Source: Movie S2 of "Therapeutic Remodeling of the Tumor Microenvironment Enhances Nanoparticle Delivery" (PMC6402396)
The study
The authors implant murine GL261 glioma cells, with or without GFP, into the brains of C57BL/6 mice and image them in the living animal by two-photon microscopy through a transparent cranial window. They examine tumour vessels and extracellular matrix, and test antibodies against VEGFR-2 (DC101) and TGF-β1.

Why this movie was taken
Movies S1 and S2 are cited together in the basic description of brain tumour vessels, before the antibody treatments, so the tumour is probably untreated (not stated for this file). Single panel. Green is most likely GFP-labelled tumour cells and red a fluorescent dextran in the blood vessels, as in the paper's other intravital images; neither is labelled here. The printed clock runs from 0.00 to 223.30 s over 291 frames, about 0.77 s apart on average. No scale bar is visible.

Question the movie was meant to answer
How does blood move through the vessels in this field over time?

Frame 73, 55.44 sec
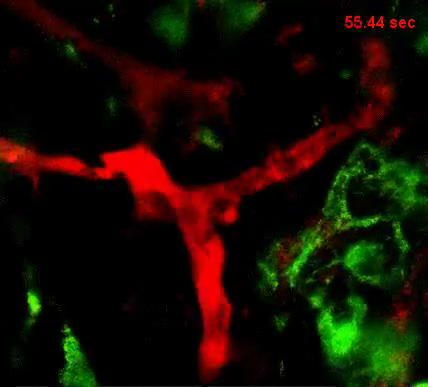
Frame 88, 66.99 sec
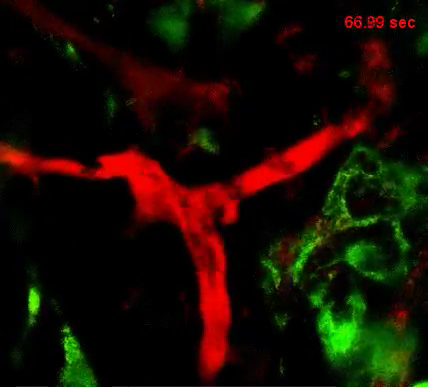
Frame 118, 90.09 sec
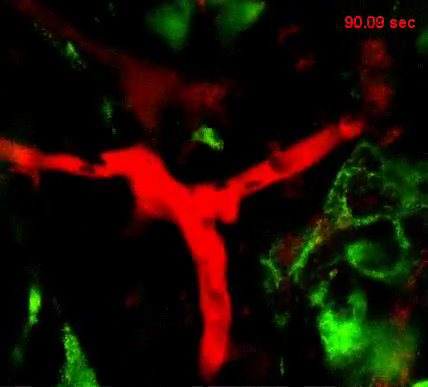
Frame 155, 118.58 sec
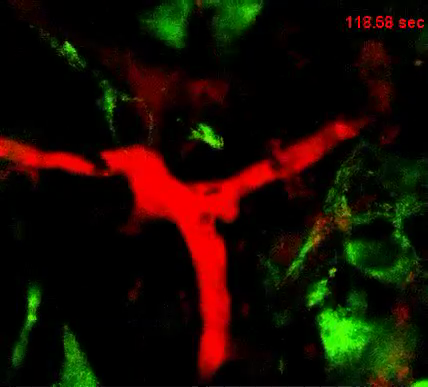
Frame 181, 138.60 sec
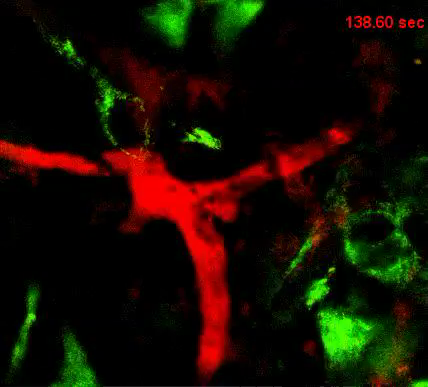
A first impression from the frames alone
One inlet carries nearly cell-free, slow plasma for about a minute, then refills with red cells. Seen: a plasma front displaces mottled blood toward the junction at about 58–67 s. The arm then stays almost cell-free, with only occasional creeping shadows, while shadows in the outlet change faster. Red-cell-rich flow returns after about 124 s. Established: uneven splitting at branches can lower haematocrit, and partial plugs can slow flow. Inference: the combined loss of cells and speed suggests a leaky upstream plug that lets plasma seep past but holds back cells. Dye filling would then report access to plasma while oxygen supply falls.

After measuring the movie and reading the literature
One tumour vessel briefly runs nearly cell-free
In one branch of one vessel beside a mouse brain tumour, blood suddenly slowed, dyed plasma replaced the blood cells over about 12 seconds, and almost no cells were visible for about 55 seconds before cell-rich flow returned.

Not testable here, and said first: what caused the episode, whether flow stayed slow throughout, and whether oxygen fell. Labelled cells, line scans, a wider field and an oxygen probe would be needed. This is one episode in one arm of one junction; the paper's only other movie shows none in four clearly mottled vessels.

What is seen is a branch that loses its visible blood cells and regains them. Dextran marks plasma, so cells are dark shadows. Until frame 72 the right arm is densely mottled and shadows move too far between frames to follow. At frame 73 (55.4 s) they become slow streaks heading for the junction, and the upstream bend brightens in one frame. A plasma front then moves at about 7 px per frame and reaches the junction by frames 88-90. For about 55 s time-varying mottle is 0.23-0.42 of its earlier value distally and lower proximally, apart from one bin with a creeping shadow. Mottle and fast motion return over frames 162-165.

Several measurements weaken the first account. Slow motion after the front rests on one tracked shadow and one faint one. The claim that the outlet moves faster is noise-limited; the outlet is partly clipped and its mottle never recovers. At onset the left arm shifts slightly, the top vessel dims, and the red frame-to-frame correlation is among the lowest in the movie. The recovery step in brightness is modest. Depth drifts throughout, and frame 251's red image is a misplaced match of frame 164. A depth change could therefore alter brightness; it does not readily make a front that travels along a vessel for 15 frames, nor keep cells out of unclipped pixels later, and green shows no depth step.

The best reading is a transient fall of flow in this arm with cells diverted or held upstream. Unequal splitting without a plug is somewhat likelier than a leaky plug: no plug is resolved, and bend, ampulla and outlet change together. Opening of the bend is a live alternative.

The paper describes tumour flow stasis and heterogeneity in Figs 1e and S1 but not this interval. Red-cell-flux fluctuation in tumours is reviewed in PMC7793090, and plasma flow is cited and modelled in PMC7668105; the likeliest earlier report could not be opened. What remains is a clear single example of a known kind, with a caution that dye filling need not mean red-cell delivery.

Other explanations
(a) Lower share of flow with unequal cell splitting or plasma skimming, no plug: about 40%. For: explains plasma entry, slowing and recovery by established physics. Against: upstream branch not in view.
(b) Leaky leukocyte or platelet plug, or local constriction: about 25%. For: abrupt on and off, creeping shadow. Against: no plug seen, no cell label.
(c) Opening or rerouting through the bend, bringing plasma from a previously non-perfused segment: about 20%. For: bend 13 to 59 in one frame, and it does not go dark at recovery (30 to 26). Against: the neighbouring segment was already lit; drift confounds the bend.
(d) Depth, focus, gain or clipping as the whole explanation: about 10%. For: continuous drift, small vessel shift and top-vessel dimming at onset, outlet mottle never recovering. Against: a front travelling over about 15 frames, low mottle when unclipped, no green depth step.
(e) Edited or missing red frames: about 5%. For: frame 251's red is misplaced; red correlation is low at 72/73. Against: the front is continuous and no red frame inside the interval has an out-of-sequence best match.

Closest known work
Nearest opened: PMC7793090, review of cyclic hypoxia citing red-cell-flux fluctuations in tumour microvessels coordinated with oxygen (Kimura 1996) and total stasis <5% (Dewhirst 1996). Same: transient loss of red-cell flux. Differs: 2-3 cycles per hour, window chambers. Left as new: only the direct sight of one plasma front and recovery at a glioma vessel.
PMC7668105 (opened): models haematocrit splitting in tumour networks and cites earlier reports of plasma flow. Differs: static, not a one-minute switch.
PMC2149984 (Dewhirst 1996, cited there for plasma flow): tried, not in the open collection, so it may already contain this.
PMC10495839 (opened): brief brain capillary stalls, mostly <8 s, non-tumour.
PMC8962364 and PMC8754422 (opened): leukocyte and pericyte causes of stalls; no plasma front in passages read.

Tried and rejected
Whole-field brightening: rejected; green and the top vessel do not brighten at onset (the top vessel dims slightly). Clipping hiding cells in the arm: insufficient; in the outlet it cannot be excluded. Lateral motion: too small at onset; a one-frame jitter at frame 163. Frame 251 as a focus-jump control: unusable, red is misplaced, so no clean depth-jump control exists. Physical speed: no scale bar. Locating a plug: zoom gave no decisive object. Outlet speed comparison: downgraded as noise-limited.

